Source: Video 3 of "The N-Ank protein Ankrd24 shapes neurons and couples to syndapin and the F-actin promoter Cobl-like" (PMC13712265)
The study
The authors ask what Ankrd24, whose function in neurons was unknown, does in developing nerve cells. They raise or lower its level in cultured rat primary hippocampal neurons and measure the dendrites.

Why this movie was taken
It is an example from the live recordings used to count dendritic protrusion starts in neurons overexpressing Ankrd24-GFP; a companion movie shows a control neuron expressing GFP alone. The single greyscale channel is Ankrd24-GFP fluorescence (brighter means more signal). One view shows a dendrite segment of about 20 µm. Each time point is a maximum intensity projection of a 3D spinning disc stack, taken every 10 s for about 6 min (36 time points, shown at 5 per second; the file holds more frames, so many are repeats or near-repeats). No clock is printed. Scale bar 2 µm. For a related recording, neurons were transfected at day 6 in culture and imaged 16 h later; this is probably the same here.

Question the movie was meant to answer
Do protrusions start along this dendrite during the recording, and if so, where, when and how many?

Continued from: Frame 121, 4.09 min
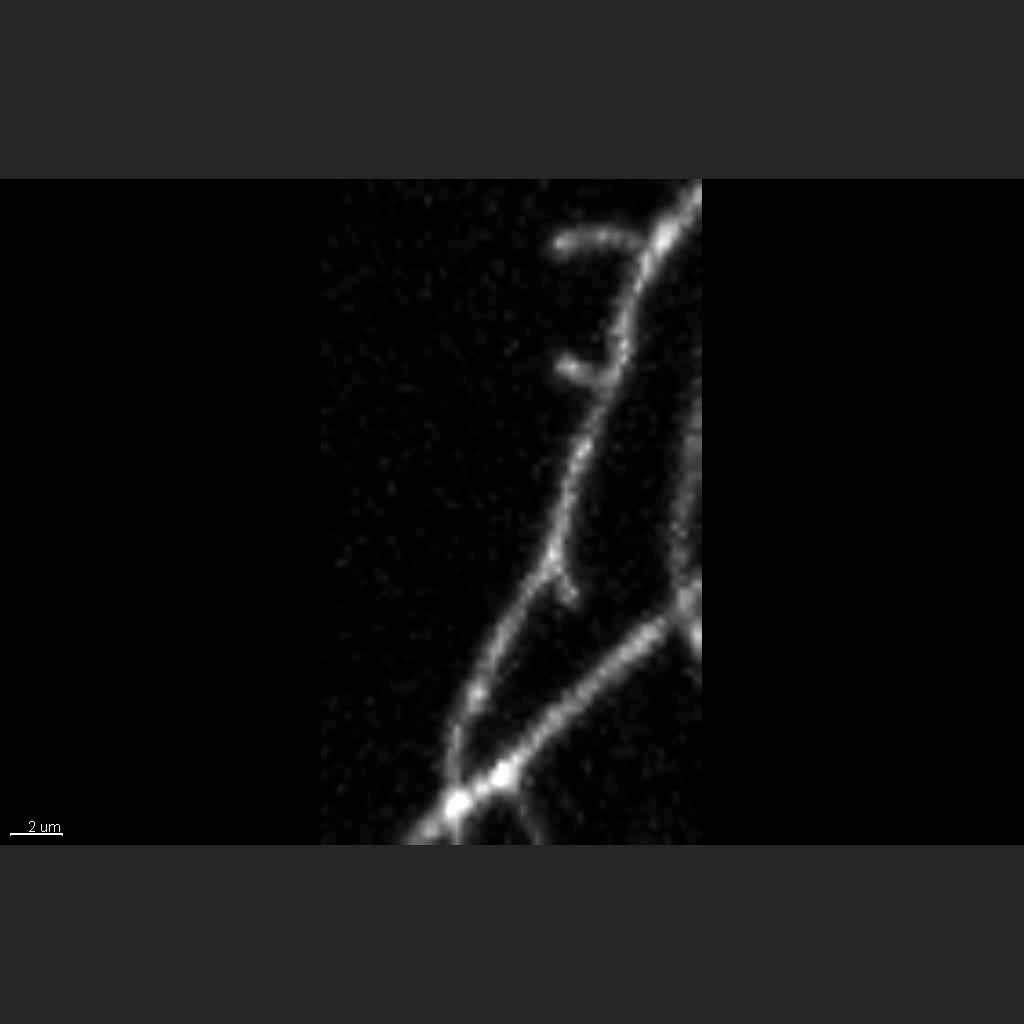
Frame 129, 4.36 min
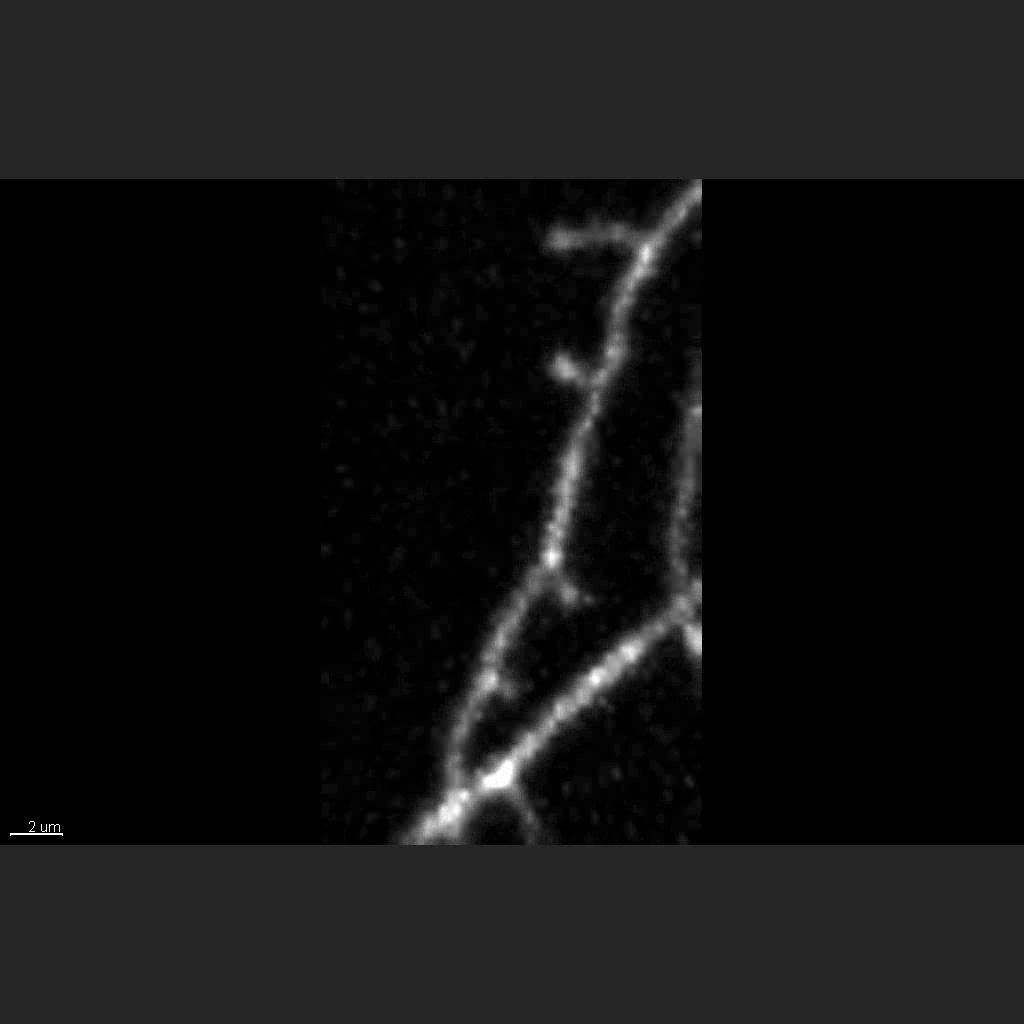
The dendrite is probably starting its third protrusion, this time from the side facing the thicker neighbour, at the place where a travelling Ankrd24-rich bead has just stopped. The bead makes a last outward step to about 3.3 µm from the junction and is compact by 4.19 min, nearly twice as bright as the shaft on either side. A nub projects there by 4.23 min, reaching about 1 µm by 4.36 min, and the bead no longer advances. The nub lies about 2 µm beyond the withdrawn second protrusion and on the opposite side, so it is not that process regrowing. Local Ankrd24-GFP has now risen before all three outgrowths, although here alone it can be followed arriving, and most other beads produced none. In similar neurons mitochondria are positioned at branch-start sites around the time of outgrowth [PMC11893792], so an arriving organelle that bulges the shaft would look the same. Actin assembly probably pushes the nub out; it must grow or last to count firmly. The confirmed count stays at two, with one candidate.

The bead past the longer baseline protrusion moves out of view by 4.33 min, continuing its outward travel. The first new protrusion keeps its length and gathers its signal into a rounded tip on a dim stalk, while the stubby one bends its tip without clear net growth.

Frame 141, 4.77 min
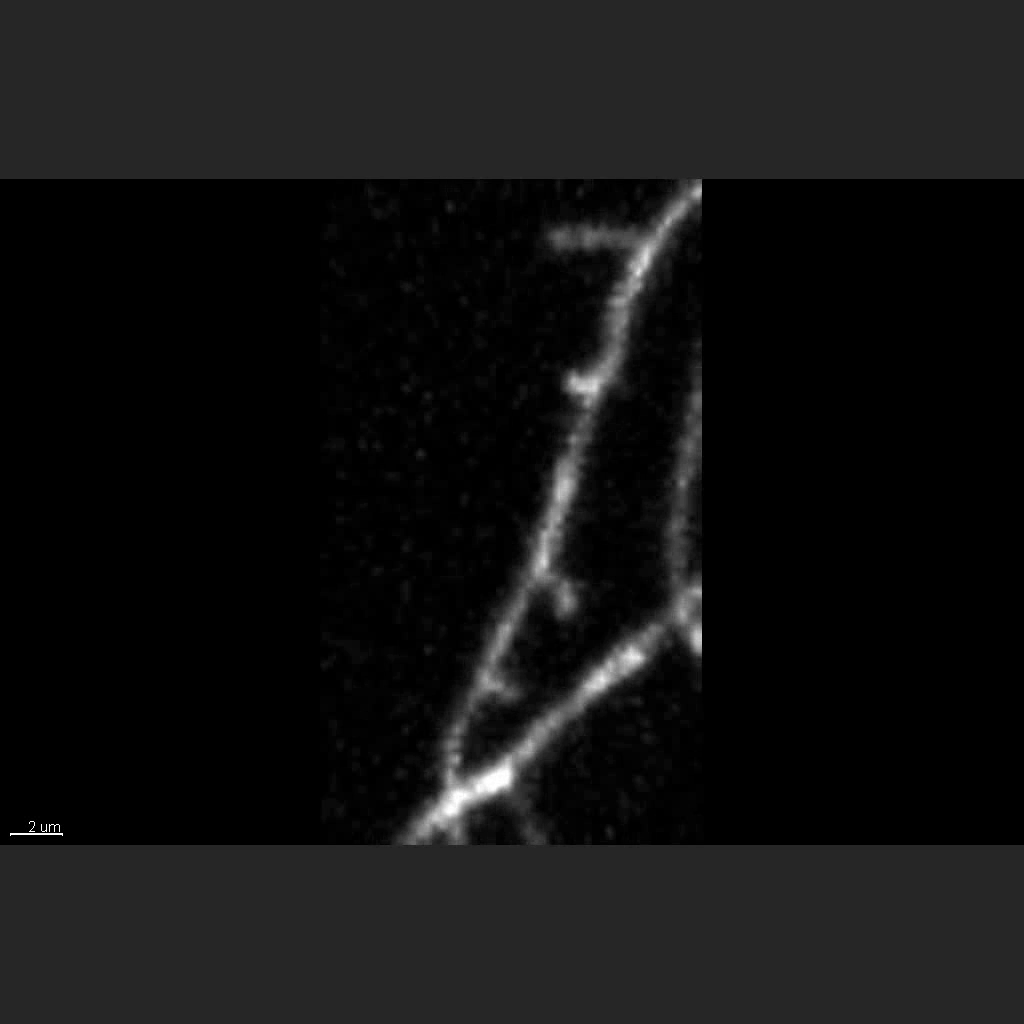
The dendrite has now made its third new protrusion, because the nub facing the thicker neighbour has lasted. It stays in place throughout and lengthens slightly, from just under 1 µm to about 1.3 µm. The Ankrd24-GFP at its base dims by the end, so no lasting bead is needed to keep it out, though some signal may have moved into it. Its slow growth suggests actin assembly only barely outpacing retrograde flow. The confirmed count is three.

The first new protrusion keeps withdrawing, from about 1.6 to 1 µm. Its rounded tip draws in along the dim stalk until a bright, blunt stub meets the shaft, as if its contents were being gathered back into the dendrite.

At the junction, the compact spot spreads into a continuous Ankrd24-rich band, so that material was mobile. The longer baseline protrusion straightens; the stubby one swings without clear net growth.

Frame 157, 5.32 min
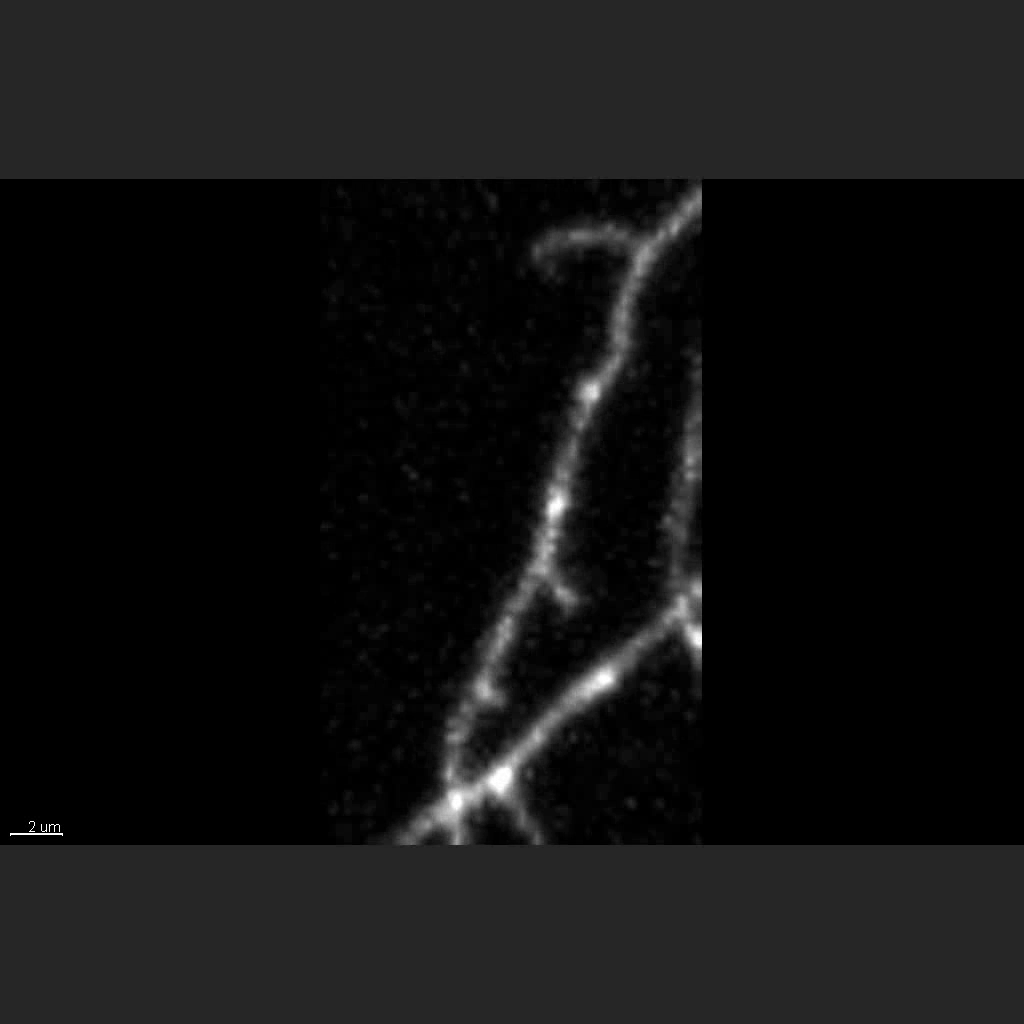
The dendrite finishes withdrawing its first new protrusion, while its third shrinks without disappearing. The first one's stub rounds into a bright knob by 4.88 min and merges with the shaft by about 5.05 min, leaving an Ankrd24-rich bead at its former base. The bead could be returned protrusion contents or Ankrd24 retained there. The shaft stays bent at this site, so pull from the protrusion cannot be the whole cause of the kink. The third protrusion falls from about 1.3 to under 1 µm by 5.05 min and then persists as a nub, suggesting retrograde flow and actin assembly are close to balance.

The longer baseline protrusion regrows late, from about 3.5 to just over 4 µm, hooking its tip again, so old protrusions stay dynamic too.

Ankrd24-GFP compacts into a bead beyond the stubby protrusion while drifting almost 1 µm toward the junction, and at the junction the band separates into two spots where side processes leave. Recurrence at these bases suggests local retention, or simply more volume. Nothing new starts; the count remains three.

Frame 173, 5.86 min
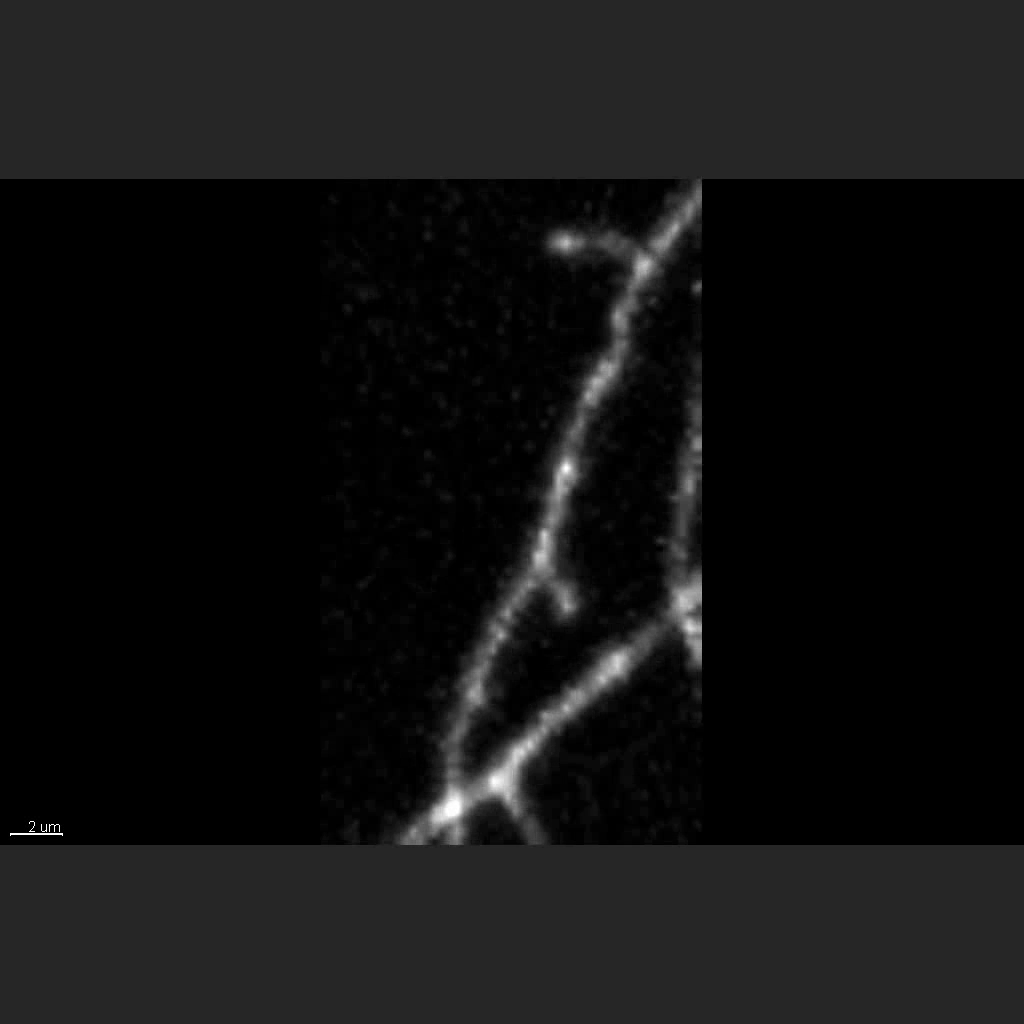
The dendrite withdraws its third new protrusion, leaving none of its three starts standing. This nub holds at just under 1 µm through 5.76 min, then shrinks within one or two images to a slight bulge on the shaft, as if retrograde flow finally outpaced actin assembly. By the label times it lasted about 1.5 min, against over 4 min for the first start and just over 1 min for the second; if images are 10 s apart each life is about 2.4 times longer, but their order stays the same.

The longer baseline protrusion reaches about 4.5 µm, then loses its hook, shortening to just under 4 µm and ending in a rounded Ankrd24-rich tip on a dim stalk. This form also accompanied shortening of the first new protrusion, so it may reflect cytoplasm gathering in the tip. The stubby one lasts without net growth.

The bead at the first protrusion's former base disperses, so any Ankrd24 retention there was temporary.

The count remains three, short-lived and probably filopodial; only comparison with GFP-alone neurons can show whether Ankrd24 raises that number.

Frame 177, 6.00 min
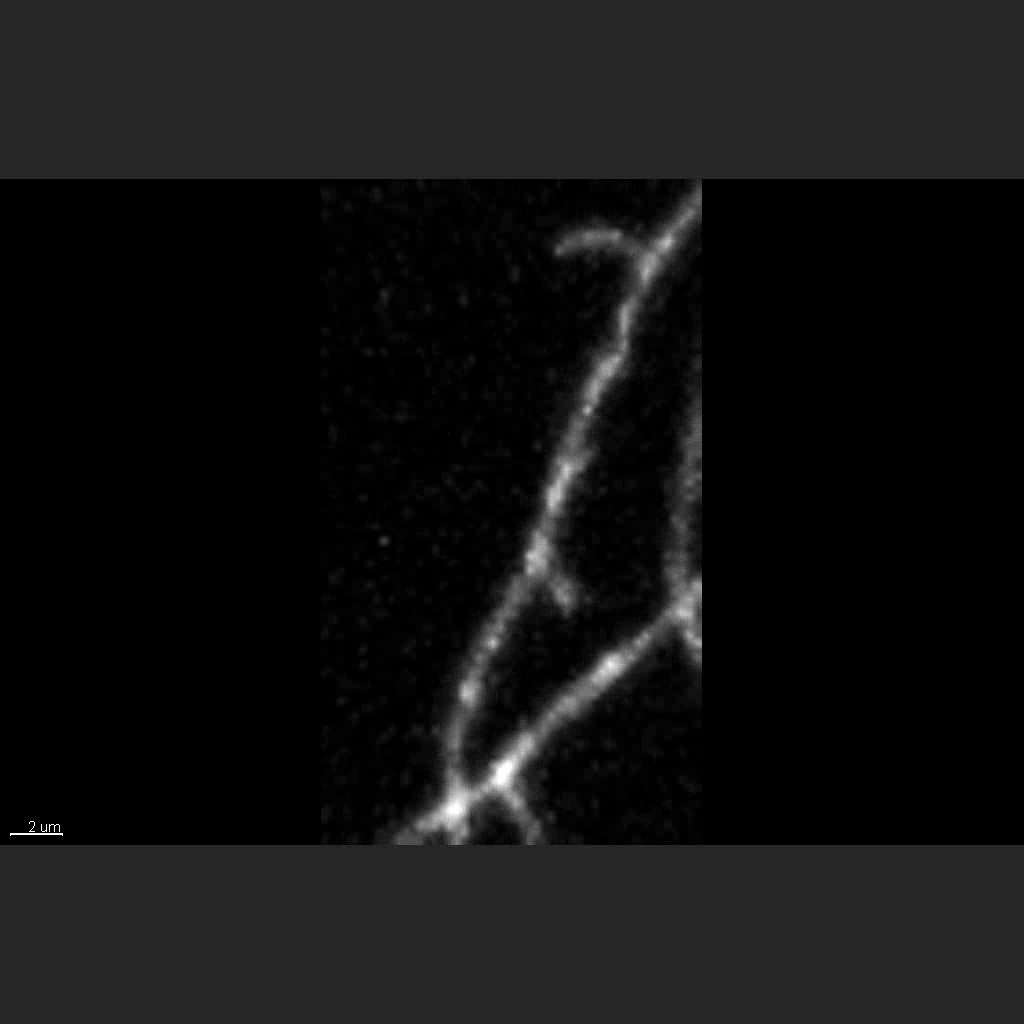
The dendrite ends the recording still remodelling its two baseline protrusions, with no new start. The longer one keeps its reach at just over 3.5 µm, but within two images its rounded Ankrd24-rich tip disappears and it becomes an evenly dim, curved process. The tip signal probably spread back along the stalk. Because length hardly fell, a rounded tip is not simply a sign of retraction. The stubby protrusion dims without clear net change in length.

At the third start's former site, only a small bead remains in the shaft, so that withdrawal holds. The Ankrd24-rich bead beyond the stubby protrusion smears along the shaft. A faint shoulder beside it at the end is too small and too late to count. The signal where the side process leaves the thicker dendrite spreads along that shaft, again mobile material or local volume.

The final count is three starts, all withdrawn, while both older protrusions survive. These starts show frequent probing of the surroundings rather than stable branching. Whether Ankrd24 drives them needs the GFP-alone comparison.

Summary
A developing dendrite probes its surroundings with short-lived processes, probably actin-driven filopodia, extending from a microtubule-supported shaft. Neither cytoskeleton is labelled, so those mechanisms are inferred from other neurons.

Two protrusions are present at the outset, and both survive while bending, hooking and changing length. The dendrite starts its first new protrusion at 0.65-0.75 min. It repeatedly shortens and re-extends, reaches nearly 6 µm by 1.77 min, and merges back into the shaft by about 5.05 min. A second begins near the junction at 1.60-1.77 min, reaches almost 5 µm and the field edge by 2.39 min, collapses around 2.6-2.8 min and is gone by 3.03 min. A third emerges at about 4.23 min on the opposite side, stays near 1 µm and withdraws by 5.86 min. Changing balance between actin assembly, retrograde flow and adhesion could produce these cycles.

Ankrd24-GFP occupies shafts and protrusions, and bright patches repeatedly shift, pause and disperse, consistent with mobile cargo or moving cytoplasm. At each of the three sites the signal rises to about 1.7-1.8 times the neighbouring shaft just before outgrowth.

The clock is uncertain. The file holds 89 different images, not 36. At the stated 10 s per image they span almost 15 min, and label times are then about 2.4 times too short; if they span 6 min, images are about 4 s apart. Order and lengths are unaffected, but rates and lifetimes are.

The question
Yes: the dendrite starts three protrusions along roughly 20 µm. The first (0.65-0.75 min) arises about 5 µm from the base of the longer baseline protrusion; the second (1.60-1.77 min) at the shaft bend near the junction; the third (about 4.23 min) between that bend and the stubby protrusion. The first is clear at 1.50, 2.86 and 4.09 min, the second's remnant at 2.86 min, and none remains at 6.00 min. The first two are firm; the third is small. The faint process opposite the thin dendrite at the junction is there from the first image and is not a start; the late shoulder is uncounted. The movie clearly answers whether, where and in what order. The number per 6 min depends on the clock: three by the label times, but only the first two fall in the first 36 images, which are 6 min at 10 s each. The companion GFP-alone dendrite, also 89 images, starts one clear protrusion, which persists; one pair of examples cannot show that Ankrd24 raises the rate.

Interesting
1. All three starts follow a local rise in Ankrd24-GFP, and before the third a bead can be followed creeping about 2 µm along the shaft and stopping exactly where the nub emerges. Most other patches precede no start, so enrichment is not sufficient. Cobl-like and syndapin I also gather at such sites beforehand [PMC8282341], and mitochondria are positioned there [PMC11893792], so the bead could be recruited protein, an organelle, or a swelling. Confidence is moderate for the sequence, low for cause. Imaging with a volume marker and a mitochondrial marker would test it.

2. Ankrd24-rich patches move along the shaft in both directions. One apparent packet can be followed from near the junction out of view, with long pauses at protrusion bases and jumps of up to 6 µm between images, while fainter patches creep toward the junction. GFP alone stays almost even along the companion dendrite, though that dendrite is thicker. Redistribution is fairly certain, motor transport less so. Faster imaging and brief nocodazole treatment would test this.

3. The stubby protrusion's tip stays nearly in place while its base ends about 1 µm farther from the junction, as the frames at 0.00 and 6.00 min show. An adhered tip could explain both its survival and its swinging; confidence is moderate to low. Imaging an adhesion marker such as paxillin, or changing the substrate, would test it.

4. The shaft kinks at the first protrusion's base as it grows and flattens when it shortens, suggesting pull. However, the shaft is bent there again as the protrusion disappears, and most of the bend at the second site was there before any protrusion, so confidence is low. Laser-cutting a protrusion and measuring shaft recoil would test this, and myosin II inhibition would probe the force's source.

